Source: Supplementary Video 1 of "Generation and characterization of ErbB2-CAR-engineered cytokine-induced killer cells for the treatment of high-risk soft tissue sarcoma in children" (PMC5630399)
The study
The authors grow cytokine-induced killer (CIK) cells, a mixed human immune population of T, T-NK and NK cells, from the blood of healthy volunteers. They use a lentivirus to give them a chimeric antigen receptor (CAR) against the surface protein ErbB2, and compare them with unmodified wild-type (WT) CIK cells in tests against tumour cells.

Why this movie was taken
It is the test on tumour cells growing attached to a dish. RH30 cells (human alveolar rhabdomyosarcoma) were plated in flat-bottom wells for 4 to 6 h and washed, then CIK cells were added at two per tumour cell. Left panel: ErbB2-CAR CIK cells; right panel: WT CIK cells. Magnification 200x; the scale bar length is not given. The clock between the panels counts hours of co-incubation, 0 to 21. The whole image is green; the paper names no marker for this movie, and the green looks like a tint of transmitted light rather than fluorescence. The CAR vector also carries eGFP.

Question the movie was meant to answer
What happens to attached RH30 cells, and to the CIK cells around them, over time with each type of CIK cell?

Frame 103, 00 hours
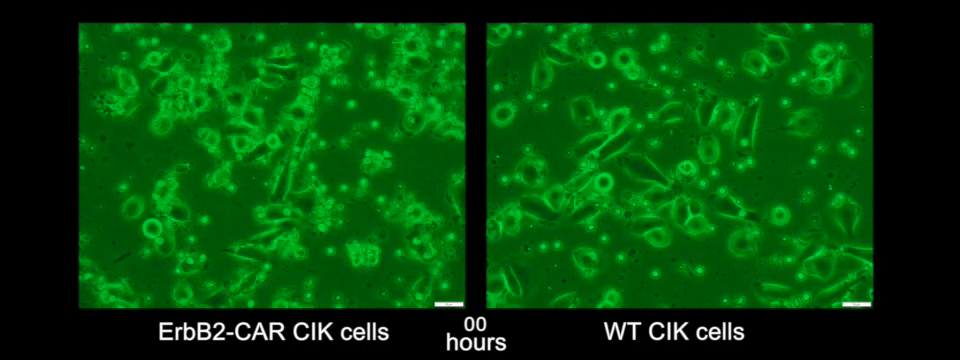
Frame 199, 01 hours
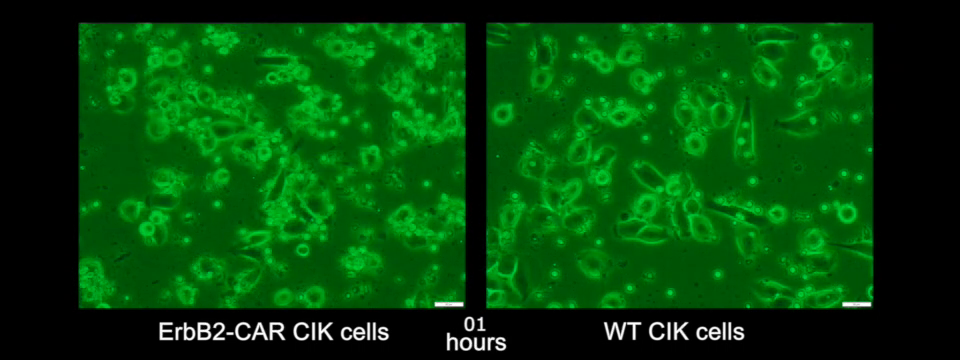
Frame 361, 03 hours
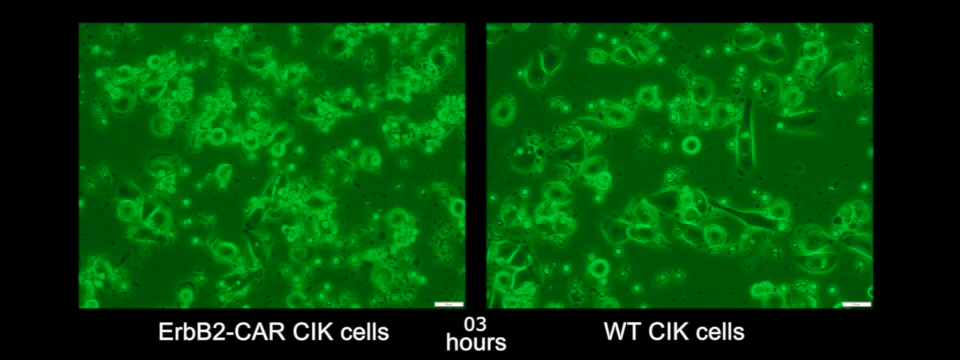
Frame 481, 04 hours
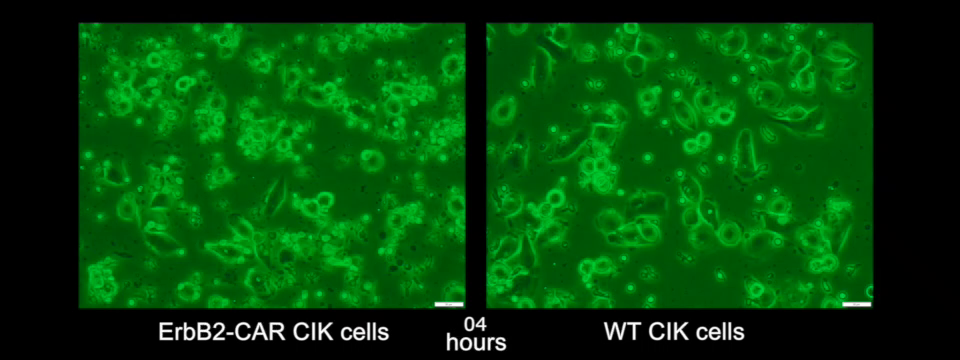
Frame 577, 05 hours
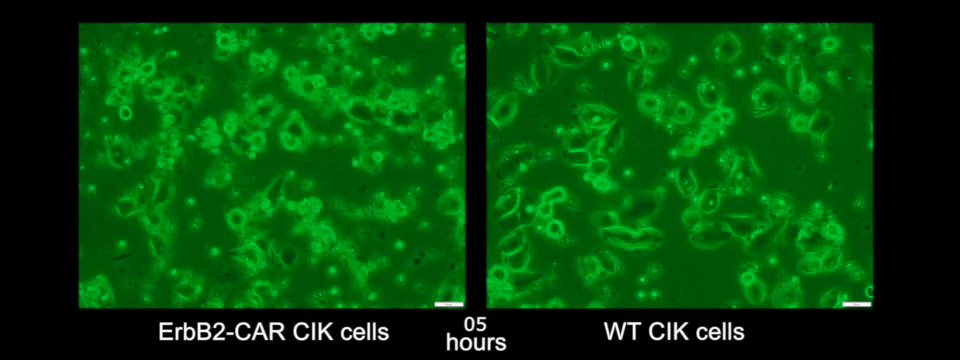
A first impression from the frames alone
One anchored tumour-cell site seems to carry CIK contact for most of 20 hours. Seen: across the sampled close-ups a tumour-sized body with small round cells on it stays at nearly the same spot from the first hour to about hour 20-21. It passes through rounded, faint, triangular, granular, broad, crescent-shaped and beaded forms while clumps around it come and go. The notes treat these as separate episodes (fading and recovery at hours 5-6, apparent loss at hour 8, reappearance at hour 9, probable mitosis near hour 11). Inference: this may be one cell or its descendants anchored under repeated contact, so a killing process lasting many hours, or a tolerated contact, rather than a single lethal synapse. Replacement by neighbours is not excluded, and the attached cells may exchange.

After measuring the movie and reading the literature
One attacked tumour-cell body stays put 21 hours
In the dish with engineered killer cells, one tumour-cell-sized body stays at the same spot for almost the whole 21 hours, but killer cells are clearly seen touching it mainly in the first 8 hours, and without a death marker the movie cannot tell a very slow kill from a dead cell that stayed stuck.

The two tests this idea needs most, a death marker and an identity label, do not exist in the movie. What follows concerns one body in one movie.

The reader proposed that an attached RH30 cell in the CAR well is held under CIK contact for most of 20 hours, implying a very slow kill or a tolerated contact.

The anchored site is real. A tumour-sized body lies near (219,172) in all 49 frames sampled from f31 to f2431, and I never saw it leave. Its surroundings are unusually stationary over two hours; over four hours it sits just below the 95th percentile for its panel. Drift is small and there are no splices.

Whether it is one object is likely but unproven. Clumps cover it around f741-801 and f1131-1256. Of 14 matches across gaps, 8 beat at least 92% of other bodies in the same frame and 2 fail. Shape changes sharply at f1256. The suggested mitosis is not seen in this body.

Contact for most of 20 hours is not supported. Scored by eye and unblinded, a small bright cell clearly touches it in 12 of 20 sampled frames up to f981, but in only 2 of 29 afterwards. Hidden contacts are possible. Two automated counts found no excess over random positions, but neither detector was reliable.

The form suggests an early casualty: rounded, then grey and granular from hour 4-5, a flat disc from about hour 11, a crescent from about hour 15, and finally beads, with no re-spreading. Two of four other CAR places examined also hold fixed remnant-like bodies for many hours. But stillness does not prove death. The living-looking central pair is as still as this body (0.82-0.88 against 0.88), and the ring-shaped remnant is stiller. At f561-1256 the body is no stiller than ordinary WT places. Abrupt local changes at f1676-1686 and f2211-2226 leave open a late loss of integrity. The time of death cannot be read.

The opened passages of the paper report only killing 'within a few hours'; its seven figures and supplement show no single-target timing. Attachment lasting about 21 h before death (PMC4011687) and death by added sublethal hits (PMC8410835) are published with proper reporters. What is left is one unlabelled example.

So occupancy is confirmed, lasting contact is not, and the duration of killing cannot be told. An early casualty that stayed stuck is the likeliest account, at about 55%. Position alone cannot separate a long kill from a long-lasting corpse.

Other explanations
1) Replacement or addition by a neighbour, about 25%. For: clumps hide the site at f741-801 and f1131-1256, shape differs sharply at f1256, and 2 of 14 cross-gap matches fail. Against: no cell seen leaving or arriving; granular core visible through f1126-1246; 8 of 14 matches rank at or above 0.92.
2) One living cell under repeated or sublethal attack that dies only at about 14 h (f1676-1686) or 19 h (f2216), about 15%. For: clear contact in 8 of 9 sampled frames at f581-981; late local changes not shared by the panel; living cells can be equally still. Against: no crawling or division; clear contact in only 2 of 29 sampled frames after f1000.
3) A lymphocyte cluster with no tumour body, under 5%: the body is larger than single CIK cells and has its own edge.
4) Artefact (dirt, splice, focus), under 2%: form changes, no panel-wide jumps.
The rivals can overlap, so the percentages are approximate.

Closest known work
Nearest, PMC4011687 (passages opened): activated CD8 T cells stay attached to adherent keratinocytes about 21 h on average before caspase-positive death. Same: very long engagement of adherent targets. Differs: murine peptide-specific T cells, labelled effectors, a death marker, many targets.
PMC5814191 (passages opened): E7-expressing keratinocytes killed after 13.3 h (perforin-competent) or 18.4 h (perforin-deficient) mean attachment.
PMC8410835 (passages opened): several sublethal CTL hits add up to death; contacts median 15 min in vivo. Same: a target visited repeatedly. Differs: reporters identify each hit and the death.
PMC4979520 (abstract only): impaired CTL detachment reduces serial killing.
PMC7641627 (searched inside, no matching passages) and PMC11831232 (search result only): ErbB2-CAR CIK cells against rhabdomyosarcoma.
LEFT AS NEW: only one unlabelled ErbB2-CAR CIK / RH30 site with long occupancy; no new principle.

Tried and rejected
Immobility as a sign of death: rejected, because the living-looking central pair is equally still (0.82-0.88). Strict bright-spot contact count: missed visible contacts at f501 and f1001. Looser count: equal to random, but it marks the body's own texture, and the intended empty control had four spots. Template tracker: shows occupancy only. Mitosis at this site: not seen. Focus jump or splice at f1681 and f2216: rejected by normal whole-panel differences. Central brightness as a viability measure: inconclusive, as readings in the central pair ranged from 11 to 67 above background. Count of stationary places (15 CAR, 2 WT): kept only as context, since the threshold was set from this site and the list includes clumps and this site twice.

